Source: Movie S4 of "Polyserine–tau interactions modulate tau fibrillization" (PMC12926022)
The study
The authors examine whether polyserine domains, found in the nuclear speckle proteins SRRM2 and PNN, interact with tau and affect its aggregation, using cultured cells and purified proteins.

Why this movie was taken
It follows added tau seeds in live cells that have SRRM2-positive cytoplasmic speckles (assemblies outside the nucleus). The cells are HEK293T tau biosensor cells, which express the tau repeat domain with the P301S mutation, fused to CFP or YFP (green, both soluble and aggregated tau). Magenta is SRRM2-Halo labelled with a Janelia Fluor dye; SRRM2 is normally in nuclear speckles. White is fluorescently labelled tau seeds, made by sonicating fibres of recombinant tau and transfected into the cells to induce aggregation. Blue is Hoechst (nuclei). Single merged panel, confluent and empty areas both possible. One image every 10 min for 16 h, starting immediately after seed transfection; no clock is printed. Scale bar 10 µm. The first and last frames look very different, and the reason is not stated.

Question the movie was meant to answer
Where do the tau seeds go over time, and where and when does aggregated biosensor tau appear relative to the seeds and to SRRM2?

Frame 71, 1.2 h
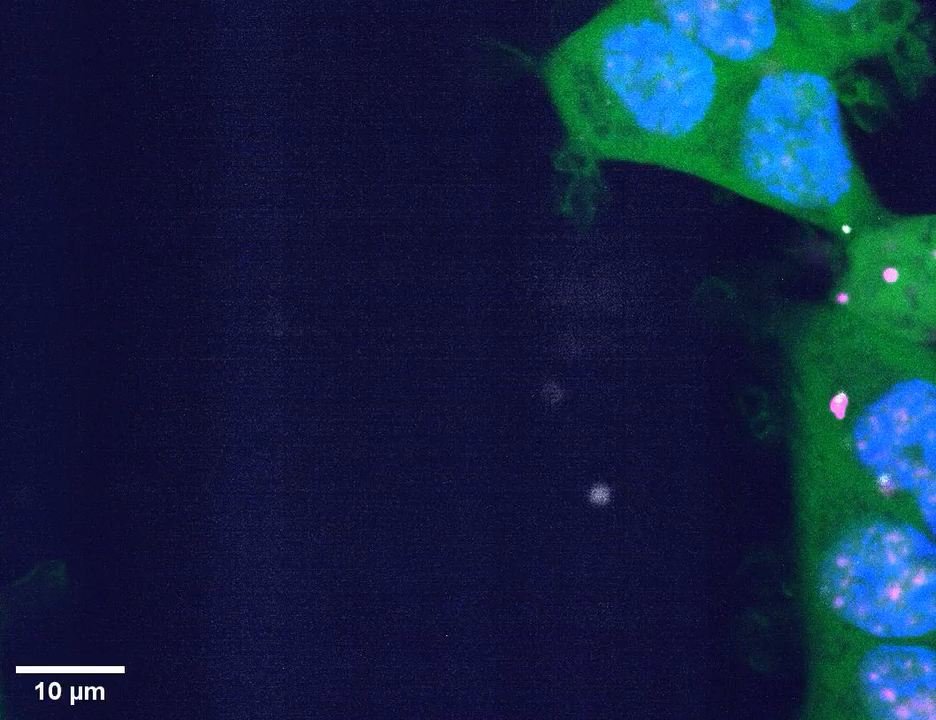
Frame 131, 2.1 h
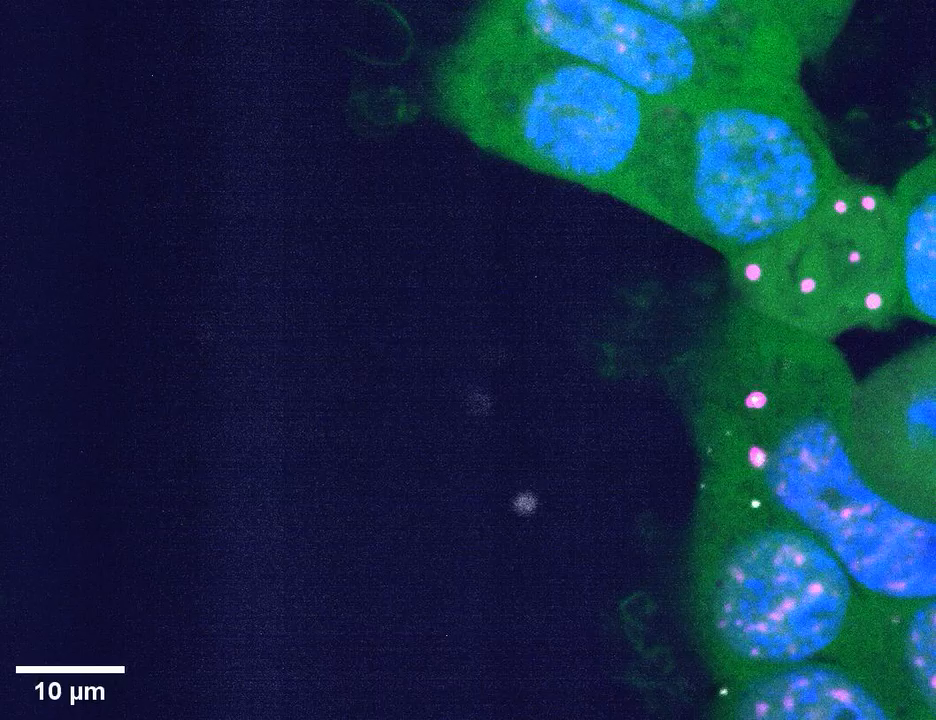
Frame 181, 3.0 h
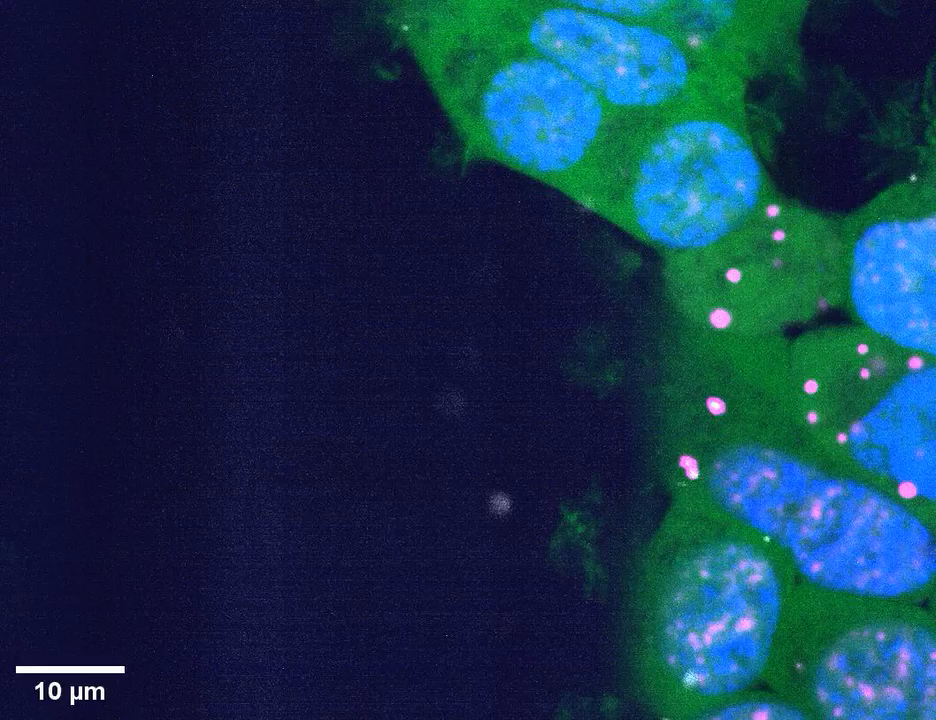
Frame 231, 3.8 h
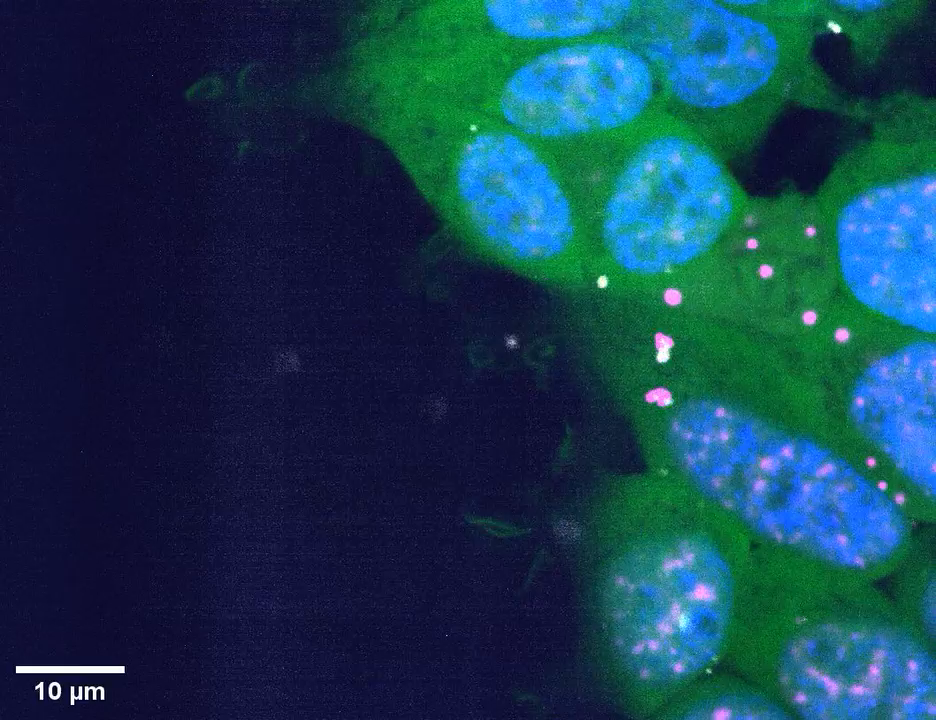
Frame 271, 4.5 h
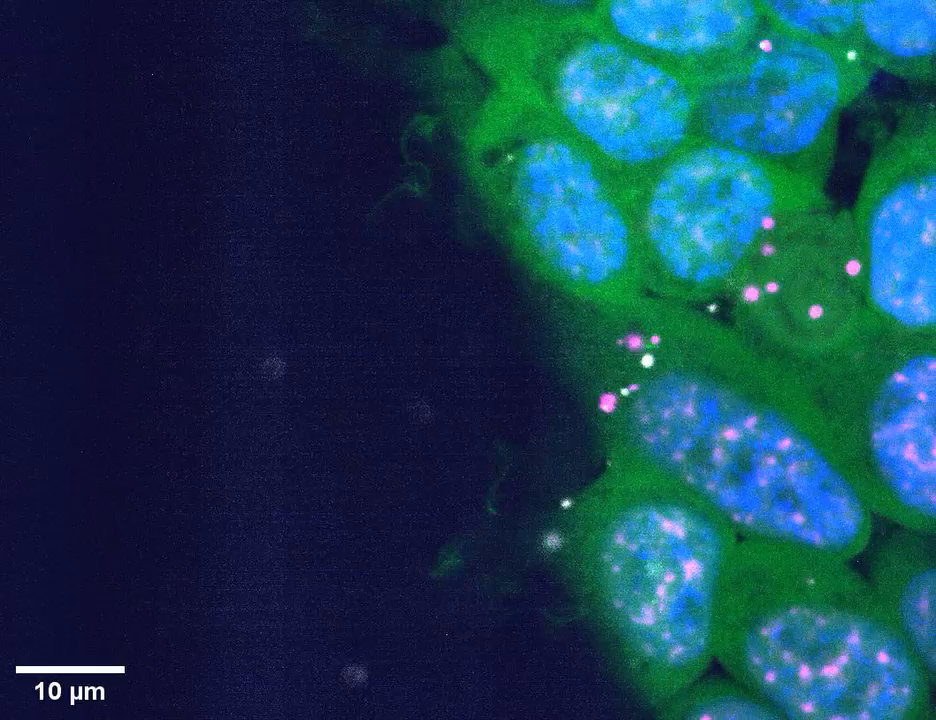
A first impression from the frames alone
The compartment with lasting round SRRM2 bodies never shows a Hoechst-stained nucleus. Seen: from about 1.2 h to 16 h this territory keeps round SRRM2 bodies but no Hoechst nucleus appears in it, although cells shift and nuclei on all sides stay in view. The notes treated this as a nucleus out of plane. Inference: it could be an anucleate cell or cell fragment, or a flap of a cell whose nucleus lies elsewhere. With no nucleus to re-import SRRM2, released speckle protein would have nowhere to go. That would explain why these bodies persist while post-mitotic bodies clear within about 2 h. If so, the 'persistent' class reflects lost import rather than a different kind of condensate, and this cell is a poor control for SRRM2 bodies in healthy cells.

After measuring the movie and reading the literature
Nucleus-free compartment keeps nuclear speckle protein in cytoplasm
One cell-sized area in this film shows no DNA in the imaged plane for over 14 hours and keeps droplets and a diffuse haze that look like the nuclear protein SRRM2, while one neighbour leaving mitosis lost the same haze in about two and a half hours; it may lack a working nucleus, but with a single plane this is untested.

What cannot be decided comes first. This is one compartment in one single-plane, merged film. A z-stack, a lamin marker or an import assay would be needed to show that it lacks a nucleus, and none exists here. Its origin is off-screen.

SRRM2 is a nuclear speckle protein. In mitosis it spreads through the cytoplasm and forms round granules; afterwards it returns to the daughter nuclei. The first reader noticed an area of Movie S4 that keeps round SRRM2 bodies but never shows a nucleus.

That observation holds. The area was followed in 88 of 88 images over about 14.5 h. It is cell-sized (median 125 µm2) and always contains bodies. Hoechst in 12 of 12 hand-placed boxes matched cytoplasm, and unmasked maps show no nucleus there. In 8 of 88 images the Hoechst value was slightly above other cytoplasm.

The area also carries a bounded diffuse haze, taken to be SRRM2 from its colour. The segmentation used a red threshold, so its 88 of 88 is partly circular; 12 of 12 boxes placed without that threshold gave 21.5-29.9, against a median of 12 for other cytoplasm. The haze did not exceed the 95th percentile of other cytoplasm in 14 of 88 images, and it rose with time, as did the background. One measured neighbour lost a similar haze, from 26 to 10, about 2.5 h after mitosis. A second dividing cell looked only weakly hazy and was not measured. The soluble tau reporter fell by about a third in the compartment and 7% in cytoplasm overall, which has several possible causes.

A cell or fragment without an import-competent nucleus fits best (about 65%; 50% truly anucleate). A nucleated cell with its nucleus out of plane and an arrested mitotic cell remain open. That lost import causes the persistence is inference. I measured clearance of haze, not of bodies. It is not a general rule: the tracked cell has long-lived bodies beside a visible speckled nucleus, and no repeat was seen in 3 other movies viewed by eye. The reader also pooled two areas; the right-hand one has weaker haze (18-22).

The passages read do not discuss this, though Fig. S3B shows the compartment at the edge of two panels. The nearest paper, PMC12807859, found speckle-protein granules exclusively in the cytoplasm when import was blocked at mitotic exit. What is left as new is one spontaneous, hours-long candidate, and a caution against using it as a healthy-cell control.

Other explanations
1. Nucleated interphase cell with nucleus out of plane, or a lateral flap, perhaps with high SRRM2-Halo expression: about 18%. For: single plane; cells vary in label. Against: bounded haze about twice other cytoplasm.
2. Arrested mitotic cell with chromosomes out of plane: about 14%. For: haze equals the mitotic neighbour's, round bodies. Against: polygonal, deforming shape and 14.5 h without a chromosome in plane.
3. Nucleus present but import-defective or Hoechst-negative: about 13% (counted within the 65%, with most of the remaining 2% slack for other import failure). The tau-dark ring at 201-271 could suggest an empty envelope, but it reshapes between images and does not last.
4. Display or bleed-through artefact: about 3%. The boundary moves with the cell across the fixed background shading.

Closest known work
Nearest: PMC12807859 (opened). Degrading RanGAP1 or Nup93 blocks import at mitotic exit; speckles are absent from nuclei and strong speckle-protein granules are found exclusively in cytoplasm. Same: failed import leaves cytoplasmic speckle granules. Differs: engineered, nuclei present, side observation, no tau. Left as new: one spontaneous, possibly anucleate case followed for 14.5 h with a lasting diffuse haze.
PMC9934293 (opened): defines MIGs and division-independent CSs, calls both transient; nucleus loss or import not raised in the passages read.
PMC8437436 (opened): MIG-derived bodies persist under the abscission checkpoint; DYRK3/CLK1 inhibition prolongs MIGs. Kinase control, not nucleus loss.
PMC4117795 (opened): enucleated cells form stress granules; different condensate.
PMC13524881 (opened): oxidative, tau-dependent SRRM2 speckles.
PMC11613458 (abstract only): KPNA3 import limits NPAT condensation.

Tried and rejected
Slightly defocused nucleus: hand boxes and unmasked B-R maps show none, while defocused daughter nuclei at 731-811 are visible; a distant nucleus is not excluded. Lasting empty envelope: ring is transient. Second instance in S3, S5, S6: none seen by eye. Lost import as the rule for all persistent bodies: rejected, tracked cell is nucleated. Not tested: individual body lifetimes; the first reader's statement that post-mitotic bodies clear within about 2 h (I measured haze, not bodies); ownership of the right-hand bodies.

